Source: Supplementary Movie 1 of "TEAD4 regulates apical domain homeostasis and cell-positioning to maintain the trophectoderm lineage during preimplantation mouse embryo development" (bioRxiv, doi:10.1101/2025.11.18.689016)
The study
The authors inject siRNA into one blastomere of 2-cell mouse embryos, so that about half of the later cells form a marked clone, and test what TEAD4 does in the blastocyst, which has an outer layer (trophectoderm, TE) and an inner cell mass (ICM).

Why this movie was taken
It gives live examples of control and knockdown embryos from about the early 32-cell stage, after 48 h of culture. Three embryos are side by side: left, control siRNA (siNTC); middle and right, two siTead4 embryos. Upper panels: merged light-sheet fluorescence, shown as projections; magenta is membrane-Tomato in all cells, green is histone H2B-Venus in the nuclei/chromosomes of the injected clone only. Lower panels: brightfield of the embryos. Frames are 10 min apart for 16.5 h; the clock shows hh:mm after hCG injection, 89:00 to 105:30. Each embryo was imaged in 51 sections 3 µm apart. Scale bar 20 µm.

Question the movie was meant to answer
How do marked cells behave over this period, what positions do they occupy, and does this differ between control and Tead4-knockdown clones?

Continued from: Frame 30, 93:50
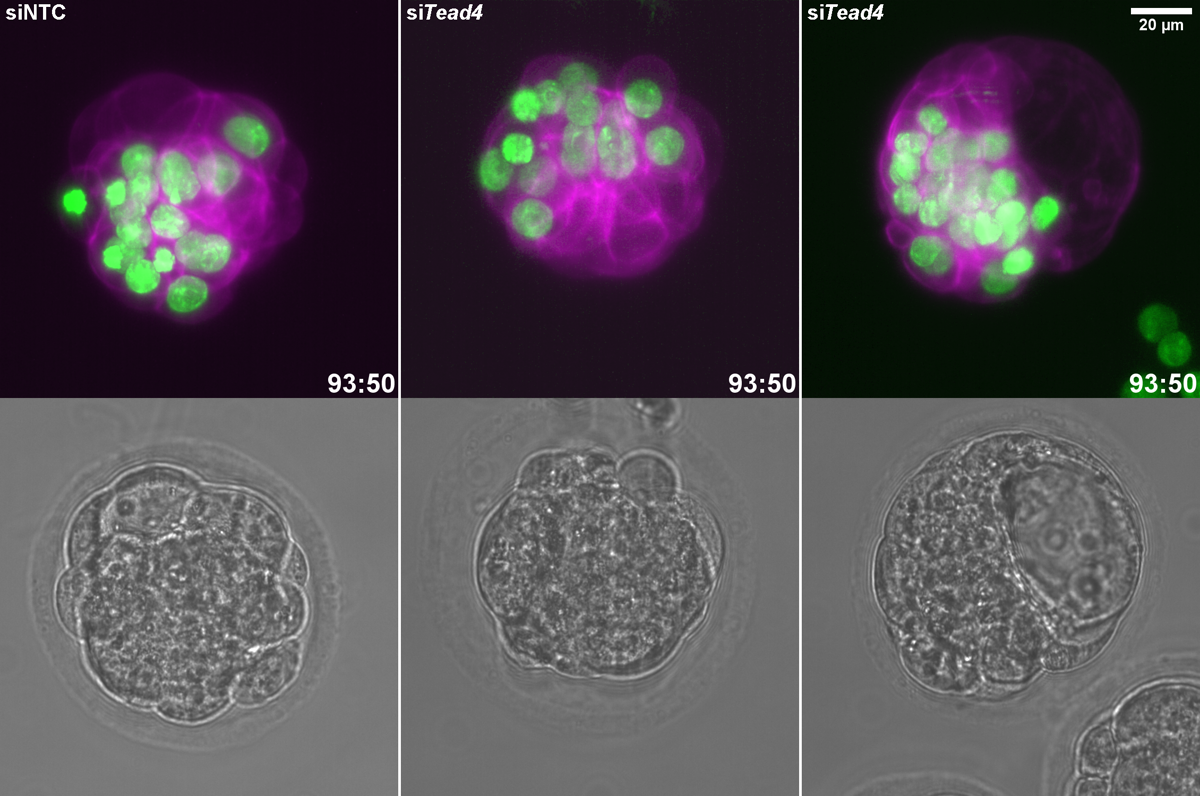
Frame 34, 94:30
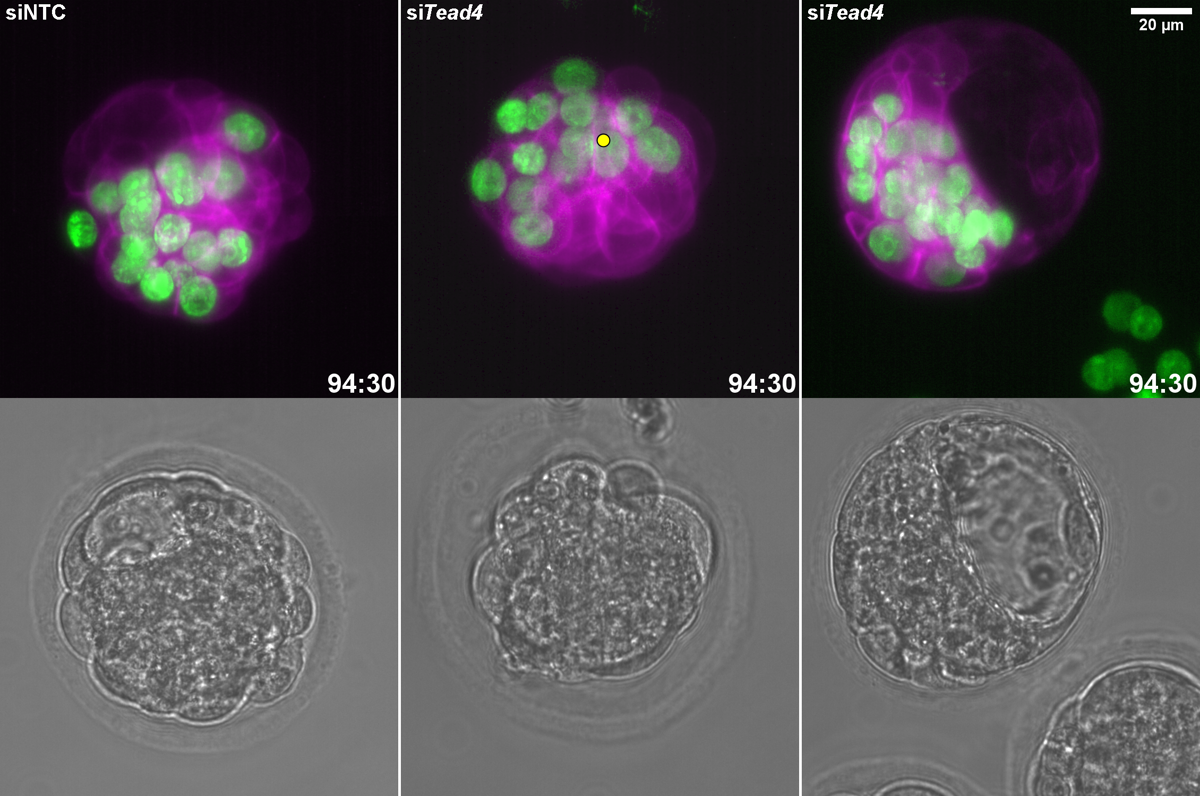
The control embryo's blastocoel is established: the smooth lucent lumen beneath unmarked cells has grown to roughly 33 by 24 µm. Its clone meanwhile completes two divisions. By 94:30 the four compact chromosome sets have mostly rounded up and decondensed, within about 40 minutes of separating. The surface daughter stays brightest and most textured, yet still at the margin, apart from the clone.

In the middle knockdown embryo, the delayed daughters keep enlarging and regaining texture, so their slow mitosis has not yet stopped them returning to interphase. The authors' dot now marks a different nucleus, among the central ones.

In the right embryo, the outer daughter beside the blastocoel decondenses into a rounded nucleus, as does another near the margin, making cell death unlikely. The first now abuts the clone, which would fit inward movement, though embryo rotation could also bring it there. The cavity appears slightly larger, with no H2B-Venus nuclei evident along its stretched wall.

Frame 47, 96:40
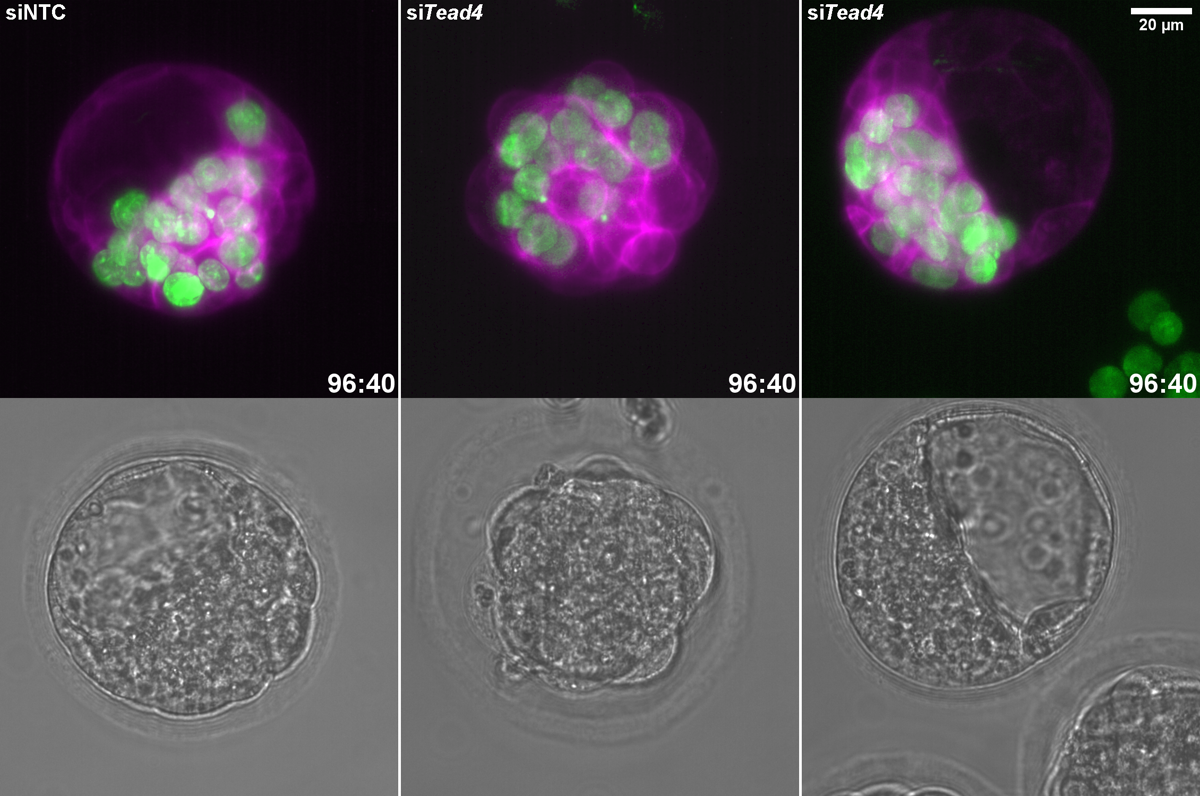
The control embryo's cavity expands markedly while its clone keeps dividing. Fluid accumulation enlarges the lumen from roughly 33 by 24 µm to about 60 by 35 µm, and the bulging outer cells flatten into a smoother surface as pressure stretches the trophectoderm. One H2B-Venus cell stays at the cavity's rim and others reach the outer margin beside it, consistent with control cells contributing to trophectoderm. Two more marked cells divide quickly: one condenses by 94:40 and splits by about 95:00, and another condenses by 95:20 and splits by 95:40, leaving one daughter at the margin. A third is mitotic by 96:20. A chromatin speck persists in this clone, so such fragments are not specific to TEAD4 loss.

The middle knockdown embryo still lacks a visible cavity, perhaps reflecting its developmental lag. The dot moves to a nucleus nearer the margin before disappearing.

The right blastocoel widens modestly, its marked clone massed opposite the stretched wall, where no H2B-Venus nuclei are evident.

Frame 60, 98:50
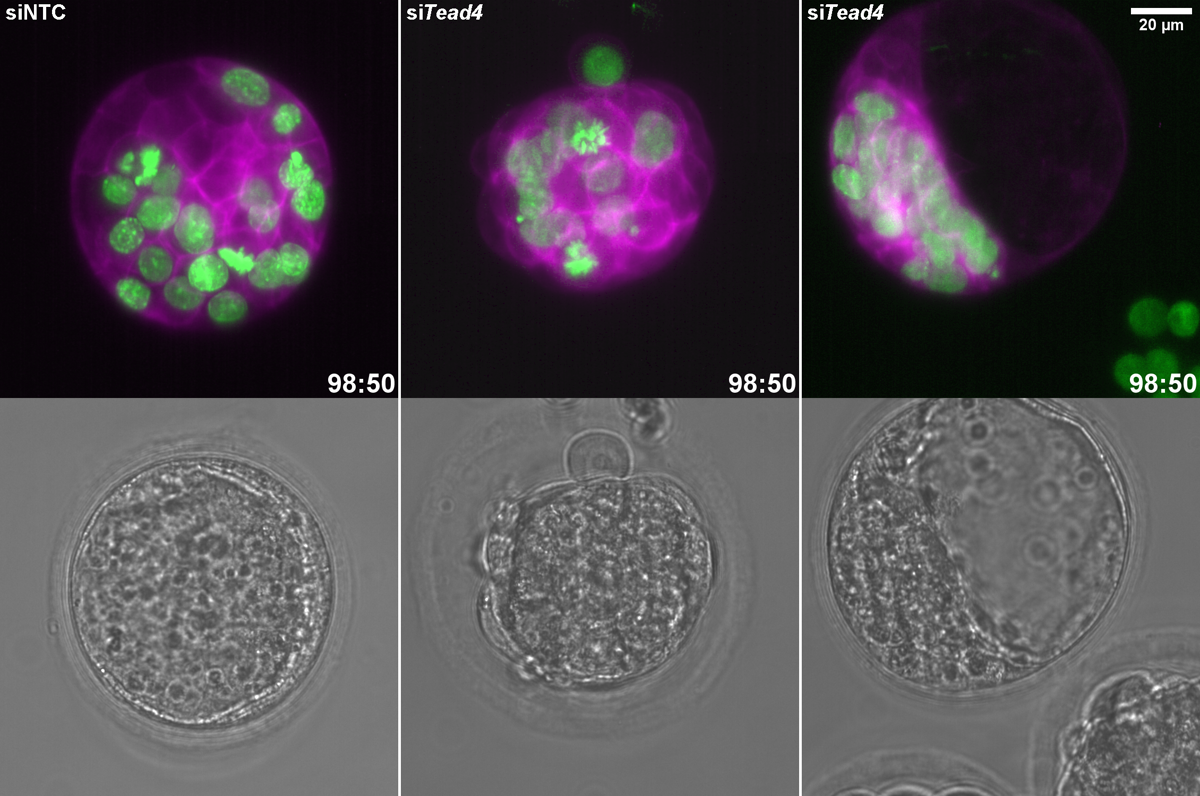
The control clone is in a wave of sixth-cleavage divisions. One cell in metaphase lies over the cavity at 97:20, apparently in its wall, as expected of trophectoderm. At least four cells split between 97:40 and 98:20, and two more have condensed by 98:50, one with a plate-like figure. Roughly 20 chromatin bodies now resolve. The embryo rolls between 97:20 and 97:40, so this wider spread is partly a change of view, not migration. It still fills its zona, so the blastocoel probably lies along the optical axis rather than having collapsed. An elongated nucleus along the margin fits a flattened trophectoderm cell.

In the middle embryo, a marked knockdown cell is pushed outward. A low surface dome rounds up to about 22 µm after 97:40, and between 98:10 and 98:40 the nucleus squeezes into it through a narrow neck, pinched like an hourglass, then rounds up again by 98:50. An intact nucleus favours extrusion of a living cell, although the clear cytoplasm also allows osmotic swelling and possible death. Two clone-mates enter mitosis; no cavity is evident.

The right blastocoel expands further, flattening the knockdown clone into a band at one pole. Clone cells divide there between about 97:00 and 98:10, and a small chromatin ball appears at the clone's edge at 97:10, then fades to specks, perhaps debris of a dying cell or a shed fragment. The stretched wall still shows no marked nuclei.

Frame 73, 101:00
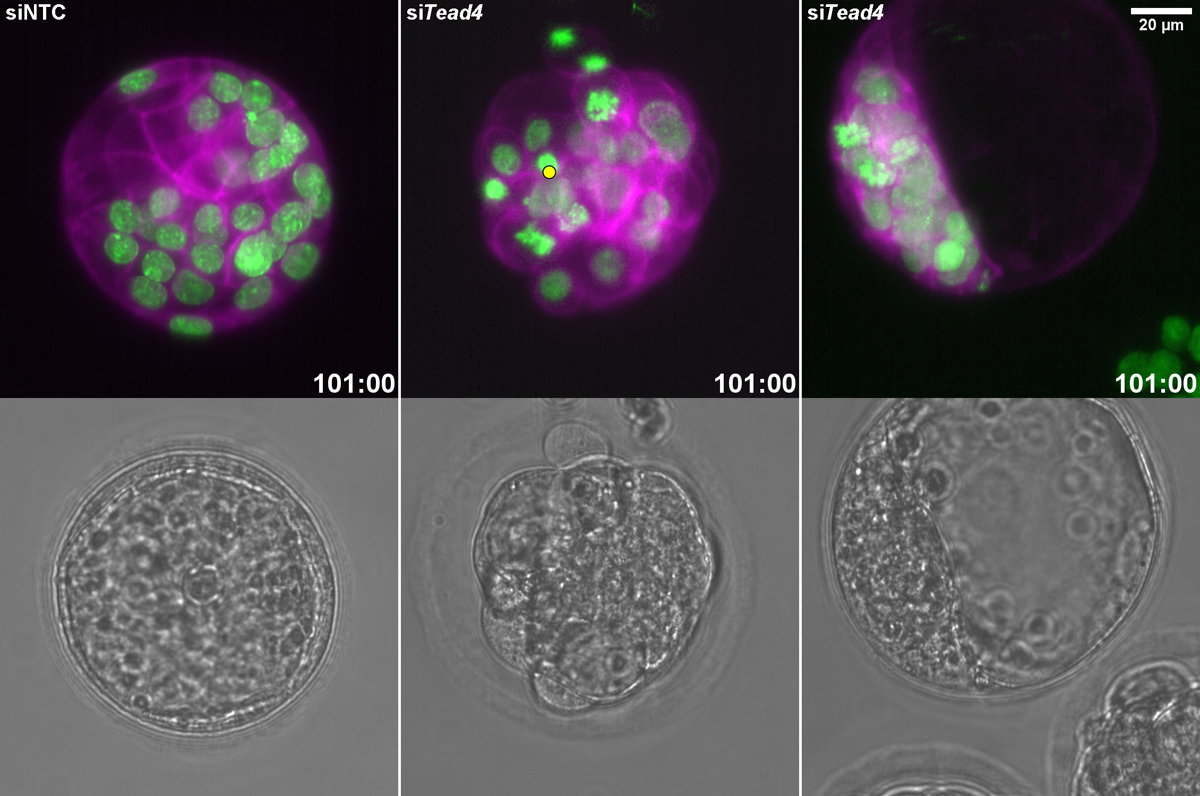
The middle embryo's extruded knockdown cell is alive and dividing, so it has not died. Its chromosomes condense between 100:00 and 100:20, align by 100:40 and split by 101:00 into two sets about 14 µm apart. It therefore keeps a working cell cycle despite losing most of its contact with the embryo. Around it, clone-mates divide in a burst. One leaves a daughter in a cell bulging at the margin and another deeper, and a second splits within about 50 minutes of starting to condense. By contrast, a third, condensed since 98:30, stays ragged and unsplit for at least 150 minutes. That is a second long mitosis in this embryo, but it could reflect the embryo's poor health rather than TEAD4 loss. This embryo is also probably starting to cavitate: a lucent area opens on one side by about 100:30 and reaches nearly 30 µm, and another appears on the opposite side by 101:00.

The control's division wave pauses, with about 25 nuclei resolved, all in interphase. As the embryo widens slightly, flattened marked nuclei lie along its margin, supporting a control contribution to trophectoderm.

The right embryo expands from about 98 to 109 µm. Its clone keeps dividing but stays at one pole, with no marked nuclei evident along the stretched wall.

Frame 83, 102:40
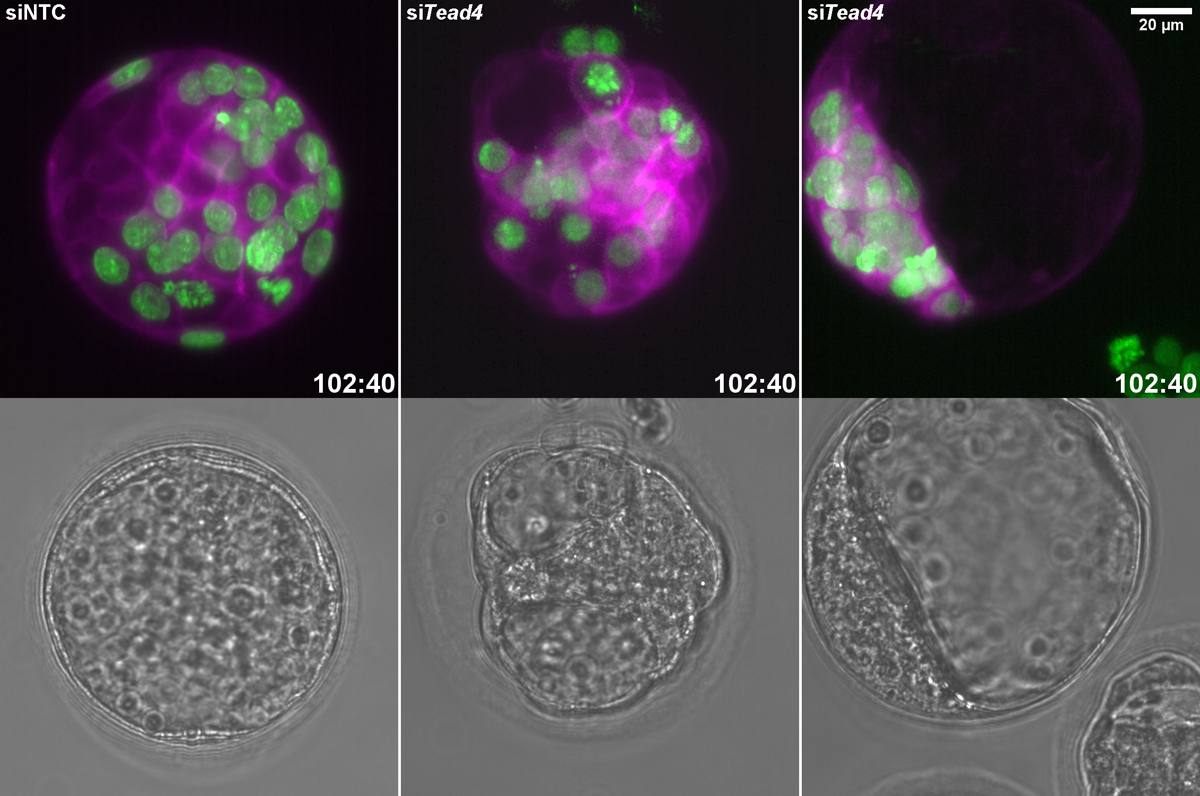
The middle knockdown embryo is now clearly cavitating, which points to developmental delay more than failing health. Two lucent cavities grow at the same time on opposite sides. One is sharply bordered by 101:30 and reaches roughly 50 by 34 µm under thin Tomato-outlined cells without evident H2B-Venus nuclei, so uninjected cells probably do much of the pumping. The other reaches a similar size by 102:10, but marked nuclei overlie it in projection.

Its extruded cell completes division, leaving two decondensed nuclei still outside the embryo. Another mitosis splits by 101:50, with one daughter nearer the margin. The prolonged mitosis, however, remains unsplit after at least 250 minutes, in a rounded cell bulging next to the extruded pair.

The control expands from about 90 to 98 µm and presses against a thinning zona, supporting a blastocoel along the optical axis. Two marked cells have newly condensed chromosomes, so divisions resume.

The right clone keeps dividing but remains at its pole, with one nucleus where clone and stretched wall meet.

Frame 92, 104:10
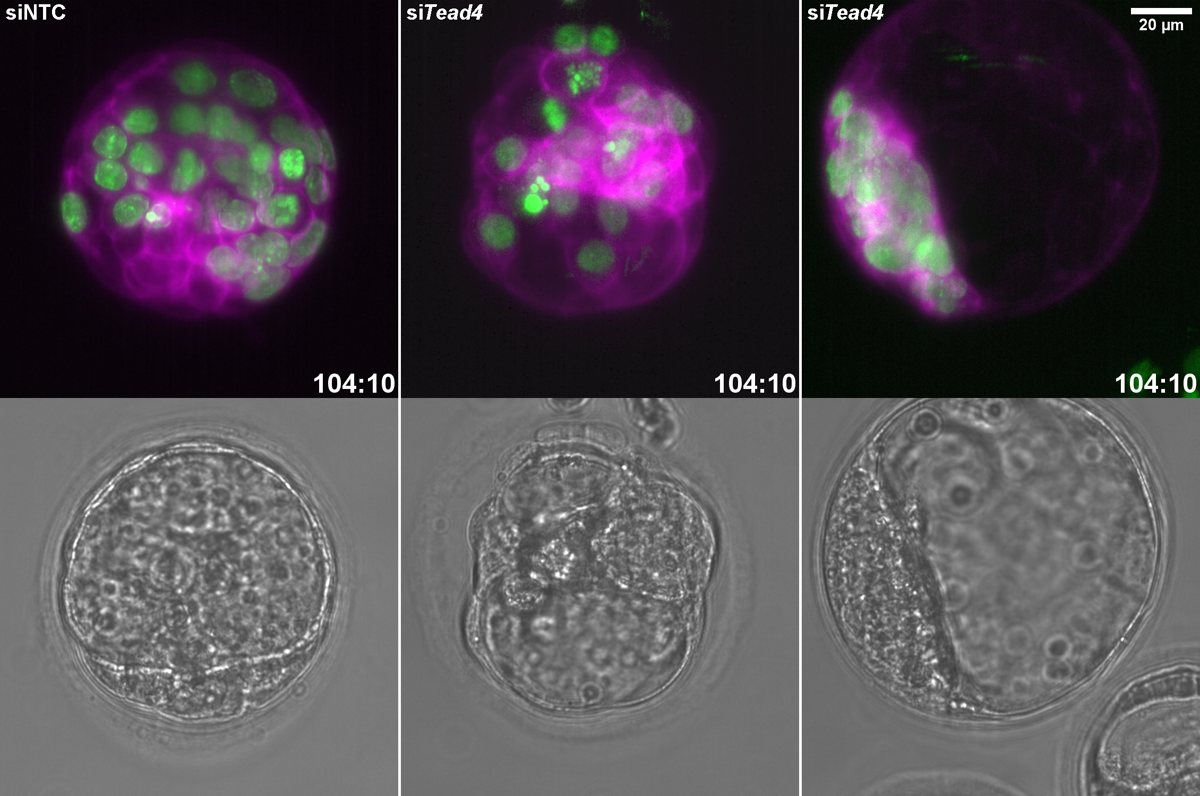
The control blastocyst suddenly loses fluid. After swelling to about 102 µm, its diameter falls to about 91 µm between 104:00 and 104:10, roughly a 30% loss of volume, and a gap opens beneath the zona. A brief leak in the epithelial seal would explain so fast a change; human blastocysts also collapse spontaneously (PMC10546075). The embryo has also rolled, showing a large cavity above a cap of cells. This confirms that the blastocoel lay along the optical axis. Many marked nuclei overlie the cavity wall, as expected of trophectoderm, while its three late mitoses split by 103:20 and their daughters decondense.

In the middle knockdown embryo, the first cavity shrinks as the opposite one grows to roughly 60 by 40 µm. The embryo's outline hardly changes, so fluid may have passed from one to the other. One marked nucleus, still textured at 103:20, collapses by 103:30 into bright, smooth balls, suggesting apoptosis. This revives concern about the embryo's health. The prolonged mitosis remains scattered and unsplit after about 340 minutes, and a second clone cell, condensed since 102:50, is also unsplit after about 80.

The right clone's mitoses subside, and it remains massed at its pole, with no marked nuclei along most of the wall.

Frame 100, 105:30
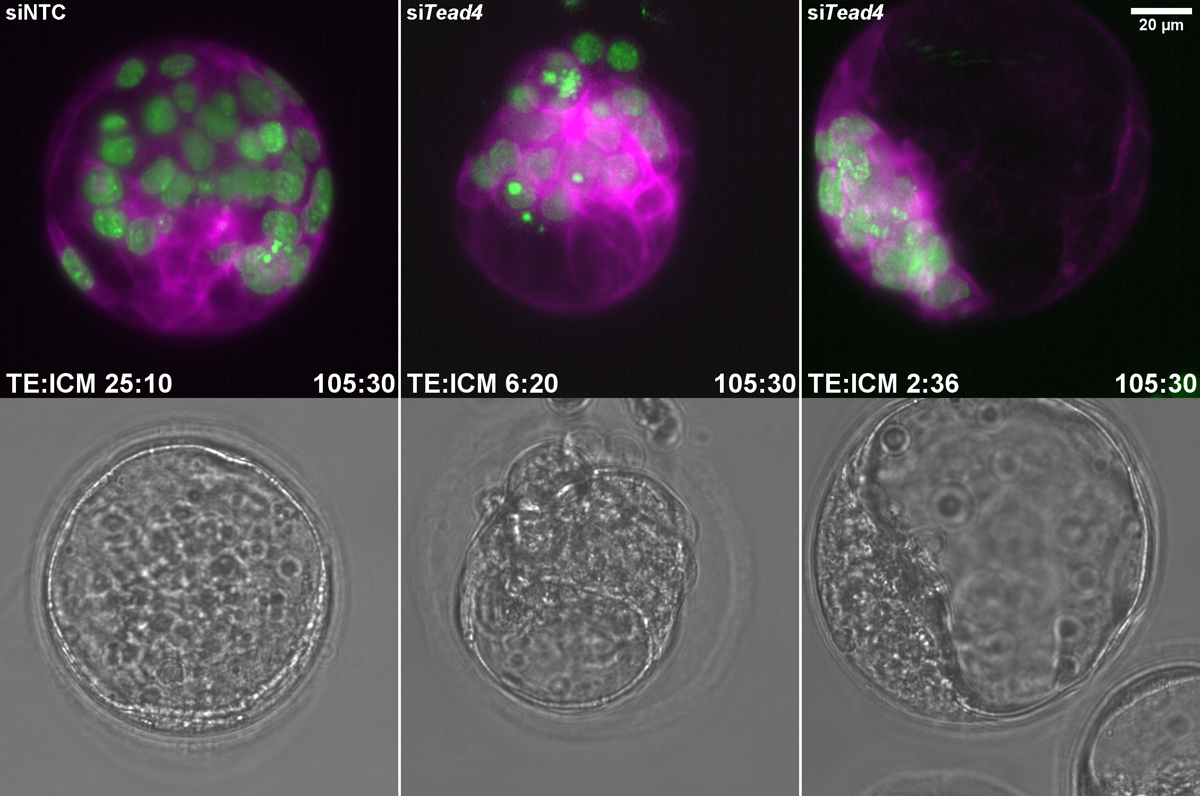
The clones end in opposite positions, which is the pattern expected if cells need their own TEAD4 to hold trophectoderm fate. The authors' TE:ICM totals, presumably of marked cells, are 25:10 for the control but 6:20 and 2:36 for the knockdowns: about 71% outer against 23% and 5%. Because uninjected neighbours still build cavities, the knockdown cells probably lose or fail to gain outer places. The movie does not show how each reached the inside.

The control reinflates from about 91 to 96 µm, so its leak resealed. In the middle embryo the smaller cavity disappears and the embryo narrows by about 6 µm, so it has lost fluid overall and keeps one blastocoel. It also rolls, leaving its clone opposite a cavity wall without evident marked nuclei; the marked nuclei I saw over it were partly a matter of view. The apoptotic-looking chromatin disperses into smaller balls, while the prolonged mitosis clumps but stays unsplit after about 420 minutes.

In the right embryo, a clone cell aligns and splits between 104:20 and 104:40. Part of its distant wall then bulges inward while the outline keeps its size, which could be slight fluid loss or local rounding of unmarked wall cells.

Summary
In the preimplantation embryo, outer cells normally become trophectoderm, which seals the surface and pumps fluid into a blastocoel, while inner cells form the ICM. At 89:00 all three embryos were solid morulae. The right knockdown embryo cavitated first (about 89:50–90:30), and its blastocoel then stretched a wall in which marked nuclei were rarely evident, while its dividing clone became a band at one pole. In the control, a lucent area probably opened by 92:30 and was a clear lumen by 93:50; its clone began dividing at 93:30, and flattened marked nuclei lay along its margin by 101:00. The control lost about 30% of its volume at 104:00–104:10, then partly reinflated. The middle knockdown embryo lagged: some mitoses were prolonged, a cell was extruded from 97:40, and two cavities appeared from about 100:30–101:00, of which one remained. Knockdown cells could therefore divide, and embryos carrying them could accumulate fluid, probably through uninjected trophectoderm. By 105:30, the authors' TE:ICM counts were 25:10 for the control and 6:20 and 2:36 for the knockdowns.

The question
The movie answers this partly. Both kinds of clone divided, but they finished in different places. Control cells spread around the blastocyst, with flattened marginal nuclei at 101:00 and 105:30. The right knockdown clone was massed beside the cavity at 93:50, 101:00 and 105:30, and the middle clone lay opposite its cavity at 105:30. With the authors' counts, this supports a cell-autonomous need for TEAD4 in taking or holding outer places. In other work TEAD4 also helps form the apical domain (PMC11189297), so weak polarity is one possible route. Exclusion was incomplete, since eight knockdown cells were scored as TE. How cells became internal is unresolved: projections hide depth, embryos rotate, and no inward movement was convincingly followed. Three embryos cannot establish frequency.

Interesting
First, two marked cells in the middle embryo had very long mitoses: one, already condensed at 89:00, split only after at least 230 minutes, and another was unsplit after about 420. Control divisions took about 20–30 minutes. This could mean faulty chromosome alignment. The delays are clear, but a link to TEAD4 is weak because none as long was evident in the right embryo. Imaging many clones with spindle markers, a second siRNA and rescue would test it.

Second, the knockdown cell extruded from 97:40, its nucleus squeezing through a narrow neck, divided outside the embryo by 101:00–102:40. It may have lost adhesion or been expelled by neighbours. The division is certain, the cause unknown. Live E-cadherin and myosin reporters, with control clones, could distinguish these.

Third, the right embryo cavitated earliest although its wall showed few marked nuclei, so uninjected cells may compensate; complete Tead4 ablation prevents blastocyst formation in other work (PMC11463960). I am moderately confident in this, but the control's cavity also first appeared beneath unmarked cells. Labelling all nuclei, staining junctions and Na⁺/K⁺-ATPase, and varying clone size would test it.

